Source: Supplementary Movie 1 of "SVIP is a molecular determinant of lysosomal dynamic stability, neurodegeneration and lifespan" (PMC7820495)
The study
VCP is an ATPase whose mutations cause muscle and nerve disease. SVIP is a small protein that binds it. The authors delete, over-express or mutate SVIP in flies and examine lysosomes, muscle, neurons and lifespan.

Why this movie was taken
It shows lysosomes in live body-wall muscle of a dissected third-instar larva over-expressing normal (wild-type) SVIP. It is the companion to a movie with SVIP carrying S82L, the fly equivalent of a change found in a dementia patient. The text suggests both were made in animals with one of the two SVIP gene copies knocked out, but the movie description does not say so. The single channel, magenta, is Spin-RFP, a tagged lysosomal membrane protein (Spinster). The muscle was imaged in calcium-free saline; the methods give a 100× objective and deconvolution for live imaging. Single panel, 99 frames; frame interval and scale are not given.

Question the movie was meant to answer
What form do lysosomes take in this living muscle, and how, if at all, do they change over time?

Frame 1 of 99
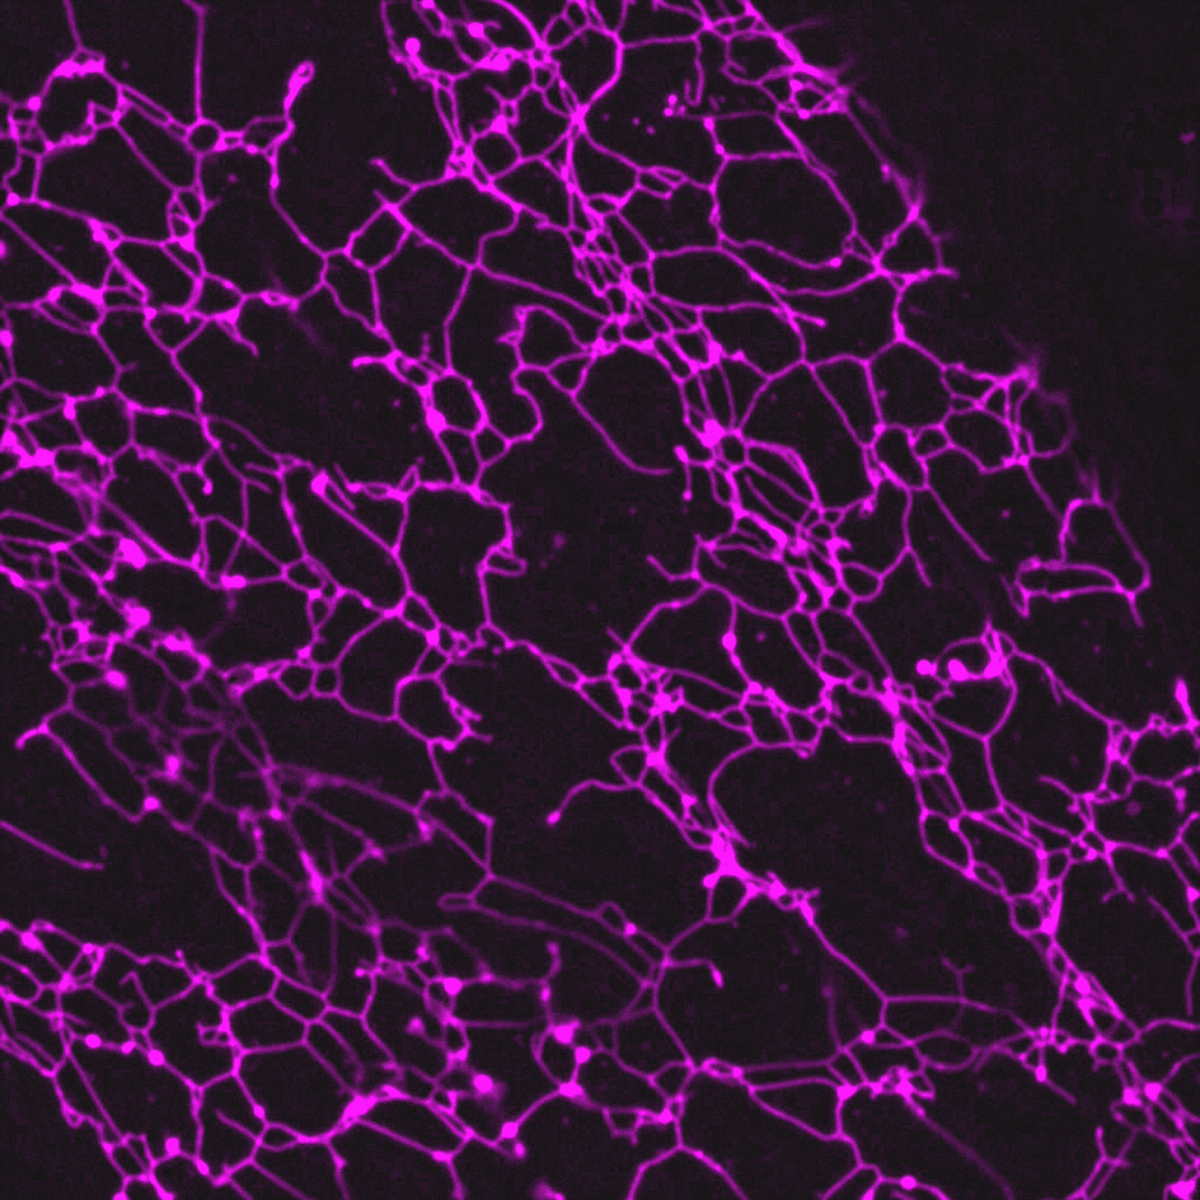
The lysosomes of this larval muscle fibre form a connected web of thin membrane tubules rather than the separate round vesicles typical of many cells. Spin-RFP, in the lysosomal membrane, traces tubules that meet mostly at three-way junctions and close into polygons across the fibre, thinning out at what is probably its edge. Lysosomes degrade material delivered by autophagy and endocytosis. In larval fly muscle, other work finds the same kind of network and shows that it needs intact microtubules and VCP, whereas knocking down the autophagy gene Atg7 leaves the tubules in place (PMC4574298). VCP, recruited by SVIP, is thought to help keep such a network intact, so this fibre, over-expressing normal SVIP, gives the reference for the S82L version.

At the start the network is extensive and largely continuous. Several tubules end freely, some with a small bulb, and may be growing, retracting or leaving the focal plane. Bright swellings at junctions and along tubules could be lysosomal bodies holding cargo, or simply tubules crowded together. Few puncta lie apart from the web. The large tubule-free areas could be nuclei or other organelles excluding the tubules, but nothing here labels them. One frame cannot show whether the web is static; the calcium-free saline should limit contraction, so later changes in connections should mainly reflect the tubules themselves.

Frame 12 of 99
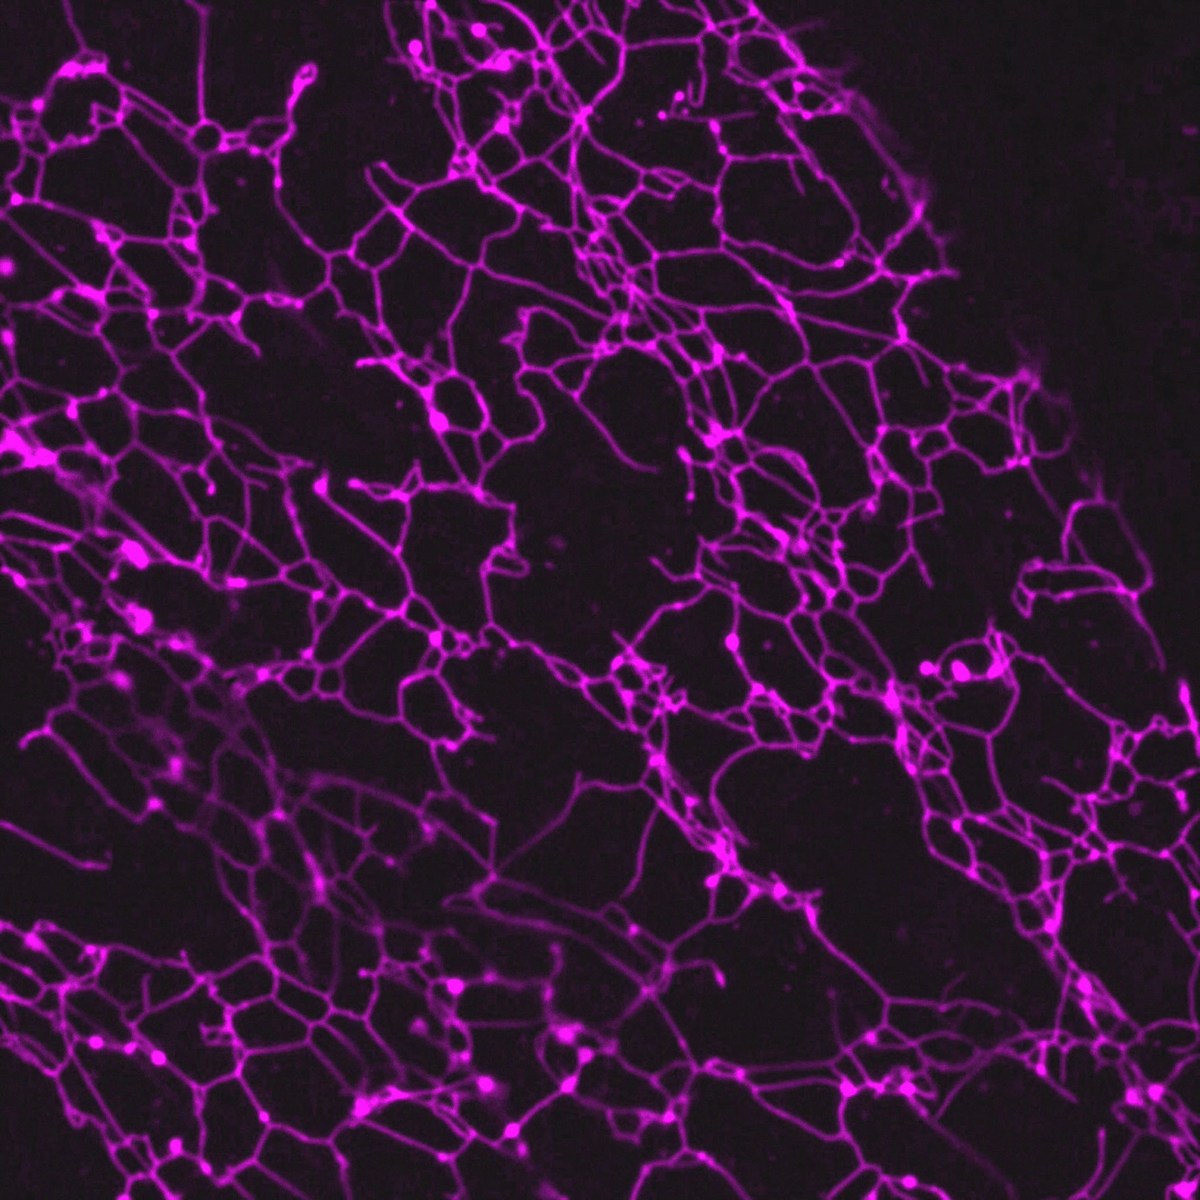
The lysosomal web keeps its overall layout while individual tubules extend, detach and make new contacts, so it is a living network rather than a fixed scaffold. In the middle of the fibre, a tubule that ended in a small bulb quickly becomes a span reaching a junction across the gap, and a second branch now descends beside it. Nearer the fibre's edge, another free end has lengthened to meet the next junction. Beside the large mid-fibre gap, a long hanging tubule loses more than a third of its length almost at once, then grows back over several frames along the same curve. Links are also lost: a tubule joined to a bright swelling comes loose, its free tip swings away, then lies shortened beside the swelling. Elsewhere a long unattached tubule has withdrawn.

Most polygons and large swellings stay put, which argues against muscle movement as the cause. Motors pulling membrane along microtubules probably extend the tips, and fusion could seal some contacts, though neither is labelled and touching tubules need not have fused. Gains and losses roughly balance, with no sign of fragmentation into vesicles.

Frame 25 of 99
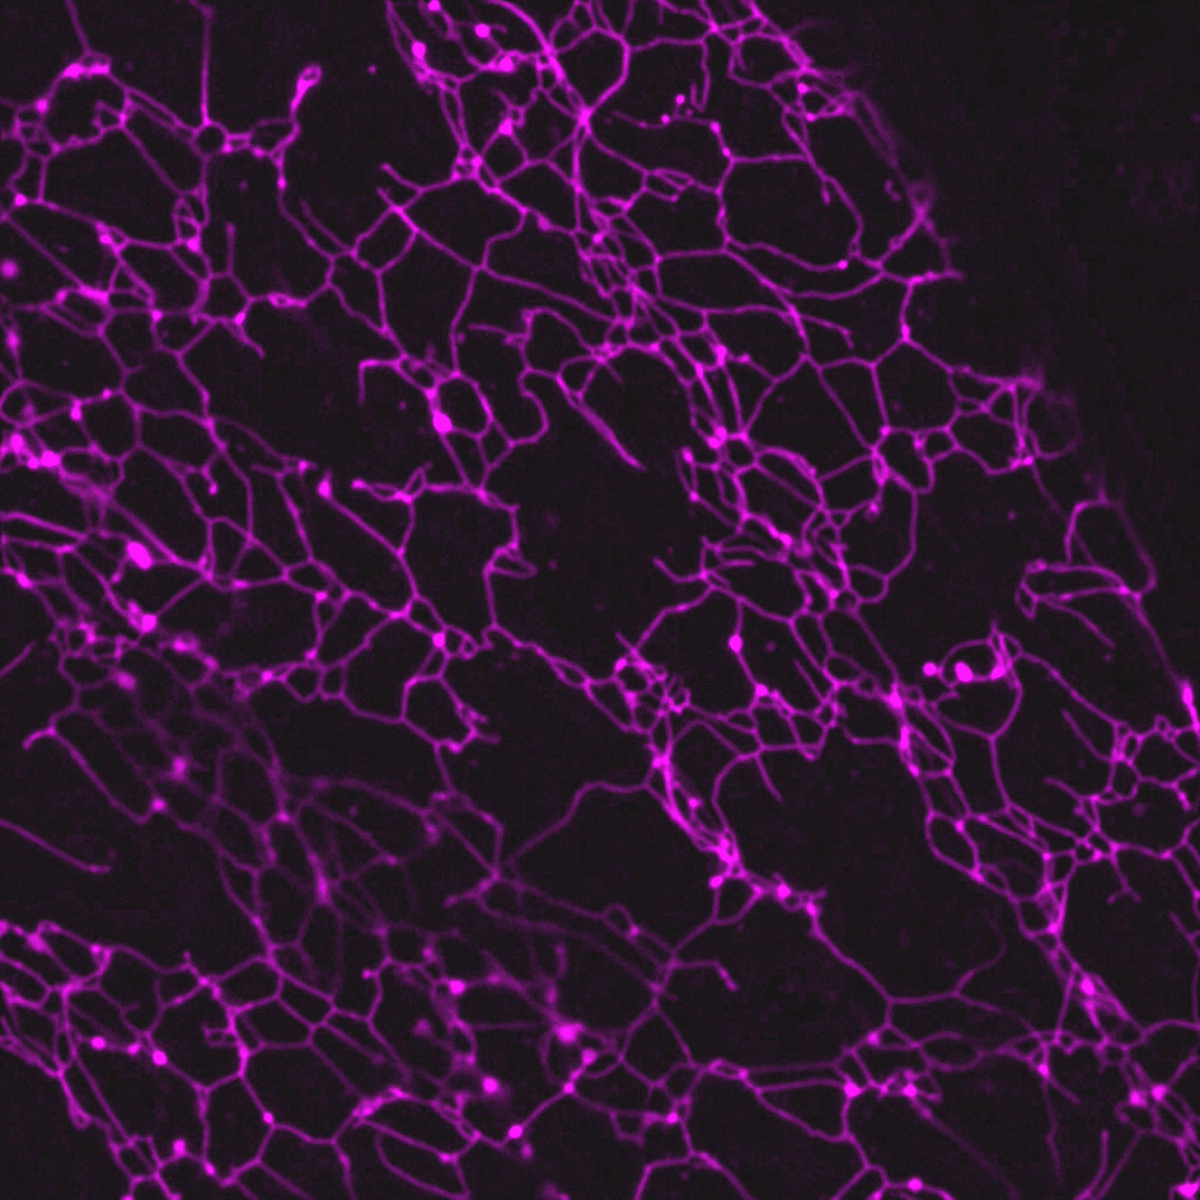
The lysosomal web keeps remodelling at its free ends, and making contact is not guaranteed. Beside the large gap in mid-fibre, the hanging tubule twice shortens abruptly and then regrows more slowly along the same curve; at its longest its tip nearly reaches the opposite side, but no lasting link is visible. Before the second withdrawal a thickening advances along it from the base, so its doubled look at the end probably comes from a second tubule on the same track, although folded membrane is not excluded.

Other tubules sprout: one runs sideways from the neighbouring loop, and another arcs up into the large gap deeper in the fibre. Toward the fibre's edge, a span loses its junction and is left with a shortened free tip, while side branches on a nearby tubule disappear, leaving a smooth arc. A tubule hanging into another gap also vanishes.

Tension in the membrane probably helps withdraw unanchored tips, while motor pulling and attachment oppose it. Motors could also pull tips back: in mammalian cells, opposing motor adaptors extend and retract lysosomal tubules (PMC12459091). Most junctions and swellings persist, so turnover reshapes local links without breaking the network into vesicles.

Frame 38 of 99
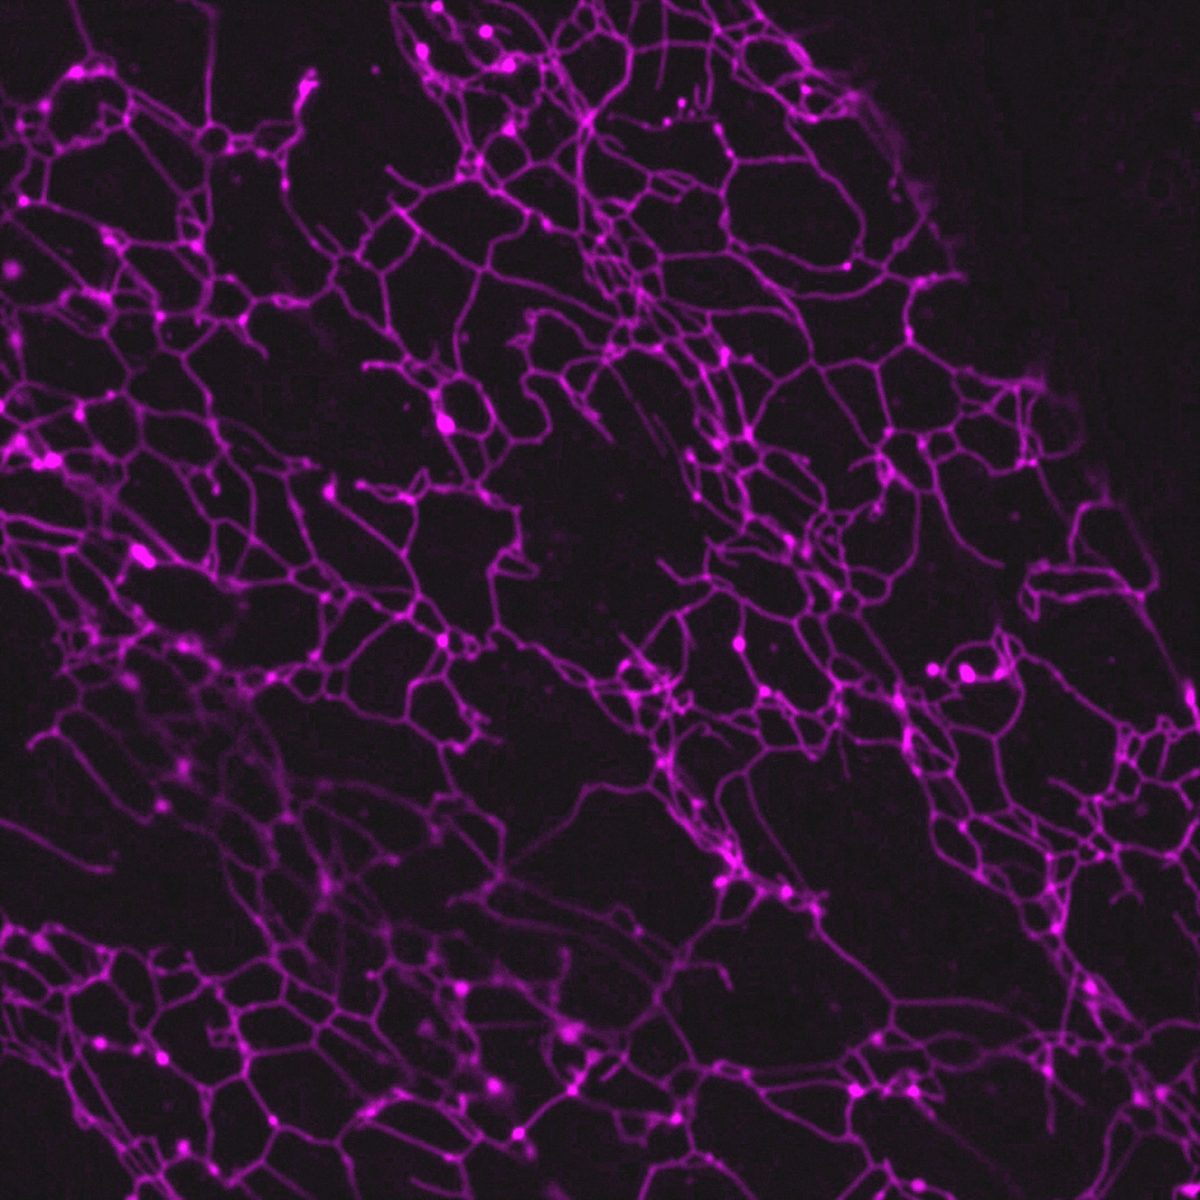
The lysosomal web goes on probing its gaps, apparently along fixed tracks, with no overall loss of continuity. Toward the fibre's edge, a tubule sprouts from a previously smooth arc and crosses most of a gap within about five frames, then suddenly loses some 40% of its length and regrows along the same curve. Motors pulling along one microtubule would explain the repeated path.

Across the mid-fibre gap, one thin tubule grows down from the upper border while another grows up from the far side. They pass and lie side by side for several frames, yet no merging is visible, so meeting end to end or running alongside is not enough to make a clear link; they probably follow a shared bundle of tracks. The thickened hanging tubule nearby lengthens and shortens again. Its thick part then draws back toward the base and leaves a thin tubule still extended, favouring a second tubule over folded membrane.

Deeper in the fibre, a fresh tip grows to the bright swelling across the gap, apparently closing a new polygon. The sideways sprout regrows once along its old arc and is then lost, as are the upward arc and several side branches. Most junctions and swellings persist, including the cluster near the edge.

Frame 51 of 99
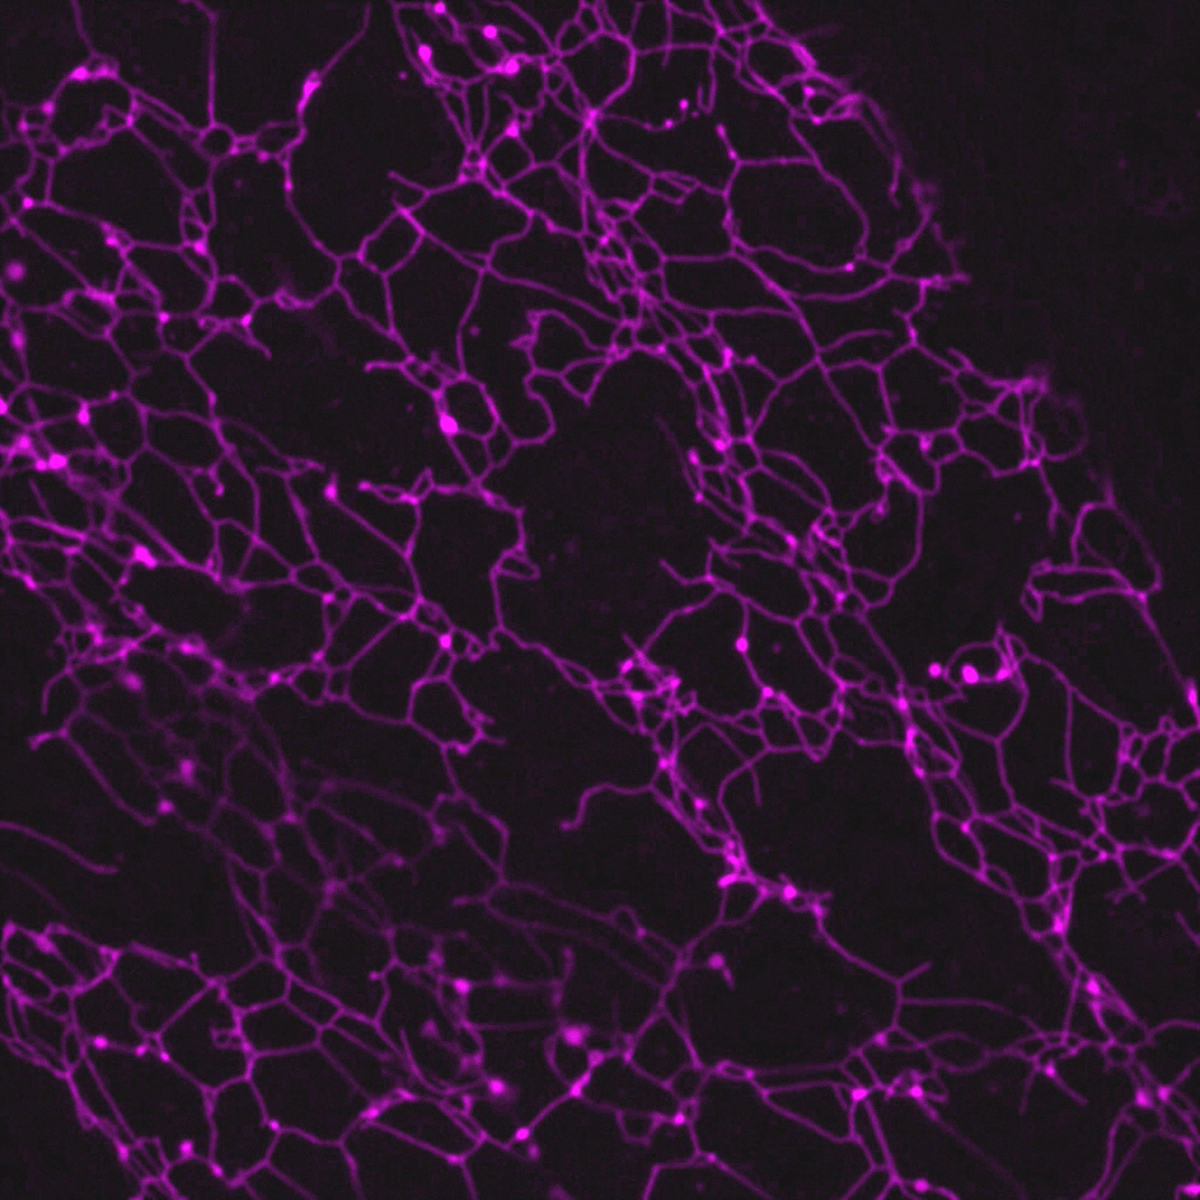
The lysosomal web loses several links in this interval but makes new ones, so local loss still does not become general fragmentation. The probing tubule near the fibre's edge first lengthens until its tip nears or touches the opposite loop, and its base thickens, perhaps as a second tubule follows the first. With no lasting link it loses almost half its length in one frame, then shrinks further and is absorbed back into its arc. This fits membrane tension or pull-back motors winning once attachment fails.

Anchored spans are not permanent either. Deeper in the fibre, one long span detaches at its far end and withdraws, and another now ends free with a small bulb. The hanging tubule and both thin overlapping tubules in the mid-fibre gap withdraw, so the overlap never became a bridge; by the end one thin tubule is re-entering from the far side.

Meanwhile, a blunt, thickened free end deeper in the fibre lies still at first, then sends out a long, thin tubule that grows steadily. The end neither shrinks nor dims measurably, so membrane probably flows in from the web as well. A round, bright swelling also appears on a short side tubule and stays, either arriving from another depth or filling in place. Near the edge, another tubule descends across a polygon and appears to join its far side, dividing it.

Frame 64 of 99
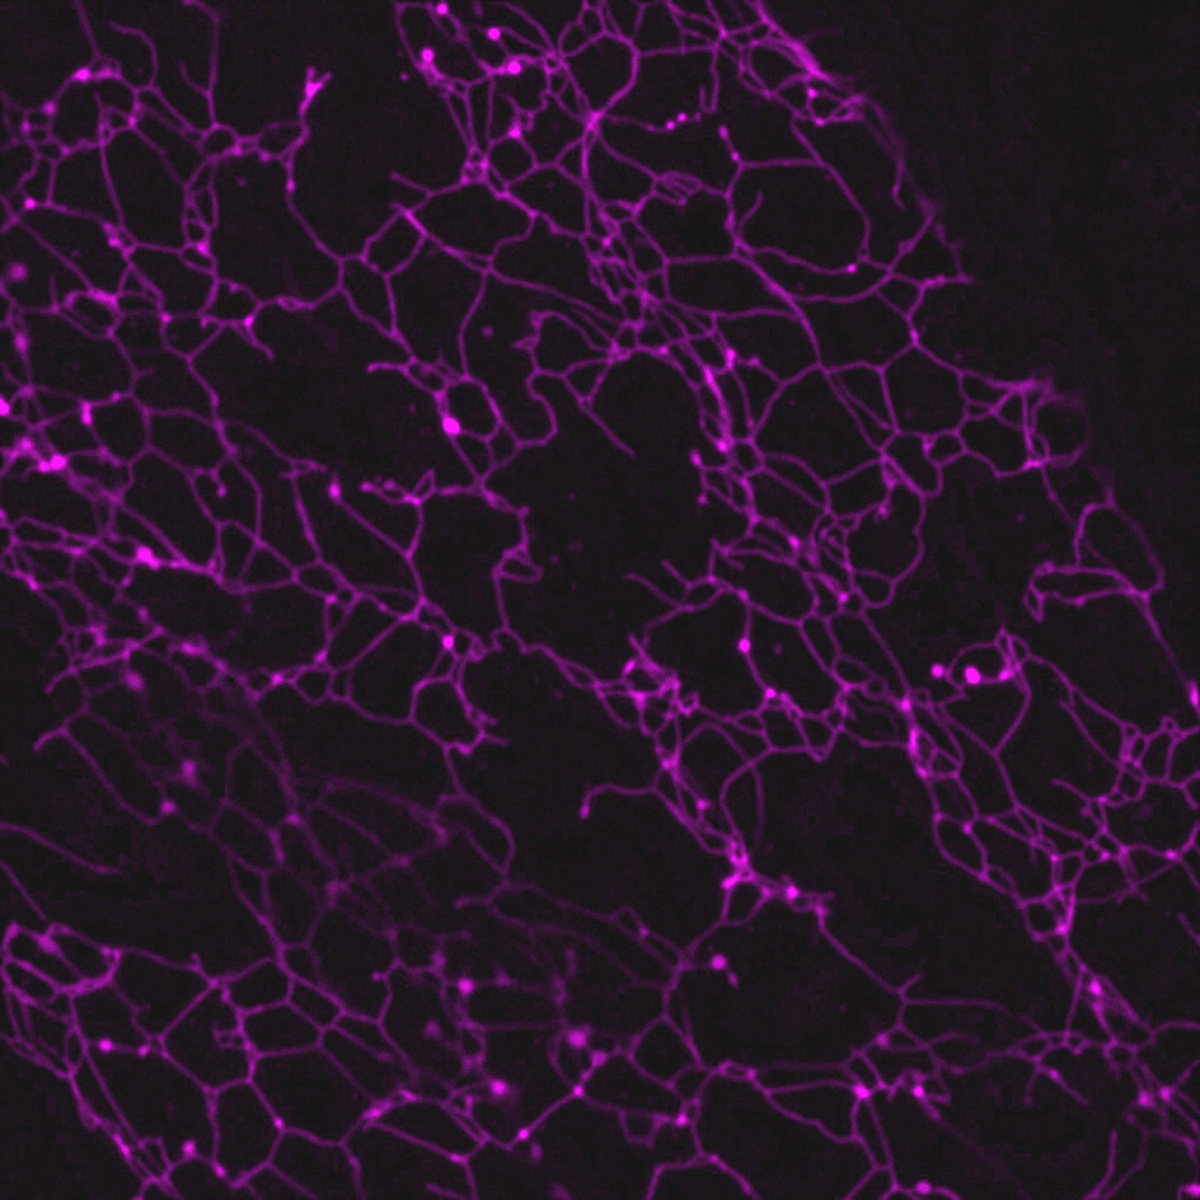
The lysosomal web goes on testing and revising its links while its main framework holds. The thickened end deeper in the fibre keeps its long tubule for most of the interval, then loses it within a few frames and is left as a swelling with short, branched tips. The membrane has probably flowed back through this end, which brightens only slightly, so how much it stores is unclear.

Near the edge, the tubule that had divided a polygon releases its far contact and shrinks to a stub, so that join was either brief or never fused. A separate tubule then grows out from the neighbouring cluster and meets the stub, dividing the polygon along a new line. Toward the left, a new span divides a large polygon, and below mid-fibre a short free tip lengthens to reach the junction cluster.

The mid-fibre gap is probed from several sides in turn. The thin tubule from the far side grows back and forth along the line where the two earlier tubules overlapped and comes close to the upper border, but it withdraws without a lasting link. As it leaves, a straight tubule from the upper loop lengthens steadily, probably by motor pulling, and another sprouts from the lower border; neither has crossed. Renewed growth argues against progressive withdrawal from this gap.

